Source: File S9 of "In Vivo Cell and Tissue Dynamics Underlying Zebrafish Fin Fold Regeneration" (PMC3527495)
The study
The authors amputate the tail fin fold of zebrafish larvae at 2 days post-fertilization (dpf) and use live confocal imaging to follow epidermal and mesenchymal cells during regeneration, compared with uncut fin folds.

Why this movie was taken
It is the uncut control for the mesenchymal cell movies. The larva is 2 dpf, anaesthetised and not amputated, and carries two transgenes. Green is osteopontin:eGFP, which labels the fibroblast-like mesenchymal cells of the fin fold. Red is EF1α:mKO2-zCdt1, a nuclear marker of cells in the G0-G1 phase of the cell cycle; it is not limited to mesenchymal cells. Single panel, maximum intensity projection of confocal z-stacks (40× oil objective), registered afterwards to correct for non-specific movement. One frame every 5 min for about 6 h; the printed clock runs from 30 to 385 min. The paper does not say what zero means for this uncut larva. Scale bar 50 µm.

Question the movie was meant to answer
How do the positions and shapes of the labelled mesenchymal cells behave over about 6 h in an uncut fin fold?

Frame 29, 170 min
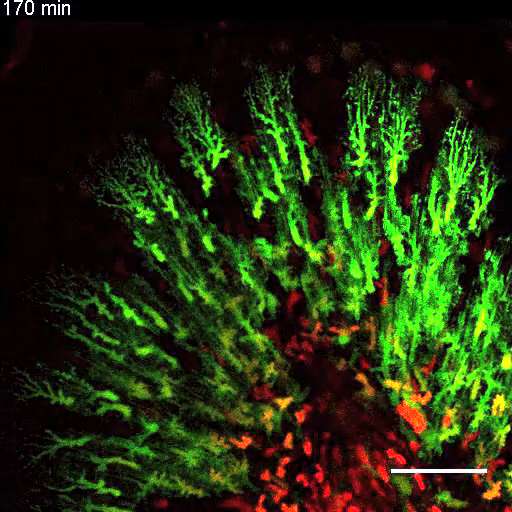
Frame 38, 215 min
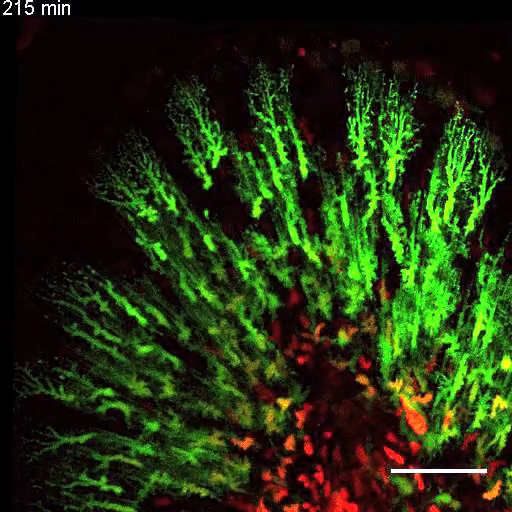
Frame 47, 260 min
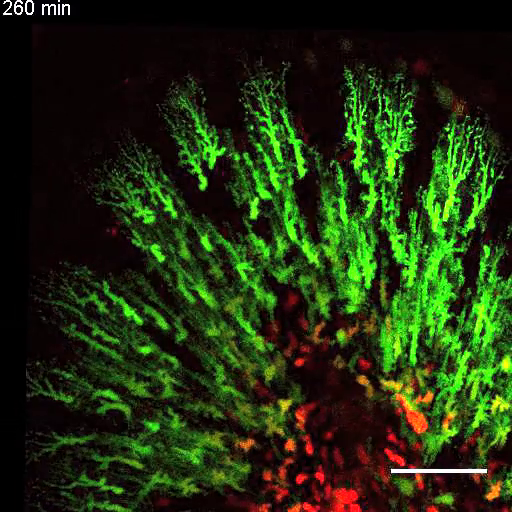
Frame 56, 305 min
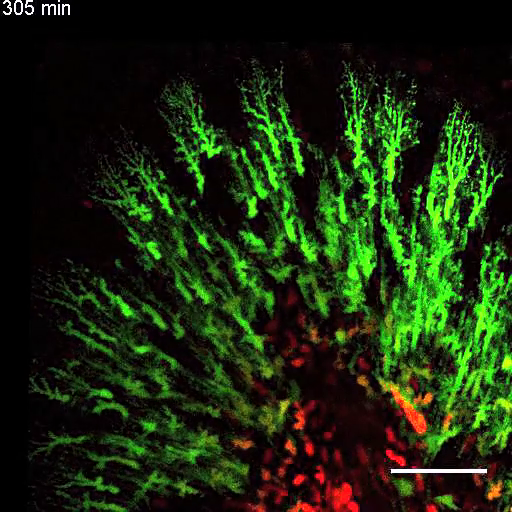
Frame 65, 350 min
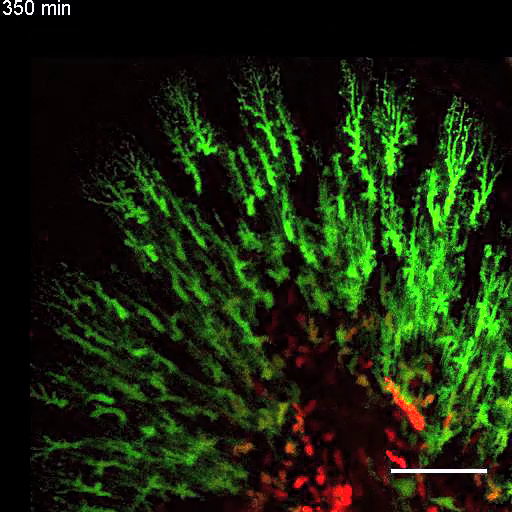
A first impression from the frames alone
A large basal Cdt1-positive body turns from an oval into a teardrop and then a lasting straight bar. Seen: the profile is a broad oval until about 170 min, tapers and grows a neck by about 215 min, and is a smooth bar about 33 µm long by about 305 min, which persists to 385 min without leaving its site. A nearby eGFP- and Cdt1-positive profile swings into line at its narrow end. Most other shape changes here are small or reversible; this one is large and sustained. Known: the marker is nuclear, and 33 µm is large for one nucleus. Inference: several nuclei may be lining up (a cluster, a small sensory or vascular structure, or a multinucleate cell), or one cell with marker outside the nucleus may be stretching.

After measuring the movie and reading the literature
Bright body stretches from oval to bar
In one uncut zebrafish tail fin, one unusually bright red-orange body beside the notochord slowly changed from an oval about 15 µm long to a straight bar about 30 µm long over roughly four hours; it may be a single cell stretching, but the projected, overexposed movie cannot show whether it is one cell or several nuclei, or what kind of cell it is.

Beside the notochord of this uncut larva lies one very bright body in the Cdt1 channel. The first reader said it turns from an oval to a teardrop to a lasting bar, and that part is confirmed for 1 body in 1 larva. With a colour gate it goes from about 14.5 × 10.6 µm at 80-100 min to about 33 × 6.3 µm at 310-340 min. On a fixed axis its proximal end stays put from 105 min while the distal end advances about 12.5 µm; drift nearby is 1.7 µm. Of 7 compact red objects in the last frame, it alone exceeds 15 µm. The course is not simple: it first shortens from 17.3 to 14.5 µm, and measured length dips while the neck is thin. Full length comes near 330 min. The neighbour's swing into line was not confirmed; a red satellite seems to join instead.

What it is could not be tested. That would need unprojected slices, unclipped red, cell-type markers, an autofluorescence control and a second uncut larva; none exists here. Roughly 70% of its pixels are clipped.

My leading reading, at 0.45, is one cell changing shape. The teardrop stage argues against a rigid body turning. File S10 holds one bright body that extends and withdraws processes and rounds up again, so a bright body in this cross can be a motile cell. But that body is smaller and yellower, and never keeps a bar form (0 of 1 movies). Several measurements weaken a debris-filled or autofluorescent cell. Of seven red tracks that stay bright, three are this body and four lie on three other objects, so slow fading is not special. Its green falls from 134 to 72, against 97 to 88 in the fan region, so its colour is not stable. Known macrophages of this age change shape within minutes, not hours (PMC8115330). Nuclei lining up (0.3) fits a nuclear marker and the joining satellite; overlap in projection (0.13) is also open. The first reader offered both nuclei lining up and a stretching cell; I cannot tell between them.

The paper does not mention the body, but Fig. 6A-C prints it unmarked as oval, teardrop and bar. Files S8, S11 and S12 do not explain it.

Seen: a slow, lasting shape change of one body. Untested: cell type, number of cells, cause and whether it recurs. What remains new beyond known macrophage shape change is small and rests on one object.

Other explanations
1. Several Cdt1+ nuclei lining up or joining. For: marker is nuclear; a red satellite seems to join at about 150-165 min; mottled, possibly paired strands in Fig. 6C. Against: single smooth outline, no countable nuclei at lower display gain. Clipping leaves it open. 0.3.
2. Overlap in projection of separate cells, including the GFP+ neighbour as part of the neck. For: the neck begins where that profile lies. Against: later the whole bar is red with the green patch beside it, and its end advances smoothly. Cannot be tested without slices. 0.13.
3. Rigid rotation or a tilted rod coming into plane. For: width falls as length grows, and no z data exist. Against: teardrop stage with wide bulb and thin neck. 0.05.
4. One very stretched nucleus. Against: 31-33 µm is well over the next red object here (14.6 µm) and over the DAPI nuclei in File S12 by eye. 0.03.
5. Lateral-line organ or vessel: no marker, a 6 µm bar not expected. 0.03.
6. Drift, bleaching or compression as main cause: bleaching would shrink an outline, not extend it; drift 1.7 µm against a 12 µm advance. 0.01.

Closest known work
Nearest opened: PMC8115330 (passages): 46-48 hpf zebrafish macrophages pass through round, amoeboid, star-like and elongated shapes. Same: stage, round-to-elongated change. Differs: AGM, macrophage marker, minutes, migrating. What is left as new: only a slow, in-place, lasting stretch of one unidentified Cdt1-positive body at the tail tip, in one larva.
PMC6413720 (passages): peripheral macrophages move in uninjured 3 dpf tails; speed not shape.
PMC5805328 (passages): fin fold mesenchyme elongated when migrating, rounded after ablation; different cells.
PMC4256085 (passages): same mKO2-zCdt1 line labels G1 nuclei, including notochord cells; no such body in the passages read.
PMC5596562 and PMC13234416: opened, no relevant shape passage found.
PMC10624656 (not opened, abstract only): autofluorescence in microglia, a caution only.

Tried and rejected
Plain red thresholds merged the body with neighbours in frames 1-35, so a colour gate and a fixed-axis kymograph were added. First drift script failed, rerun in a check. Separate R, G, B planes showed no nuclei inside the body. Lower-gain Fig. 6 showed mottling only. The idea that slow fading marks this body as special was withdrawn after a check: three other objects also stay bright, and its green falls by nearly half. Searches for pigment cells and terminal neuromasts gave no match in the titles and openings returned.

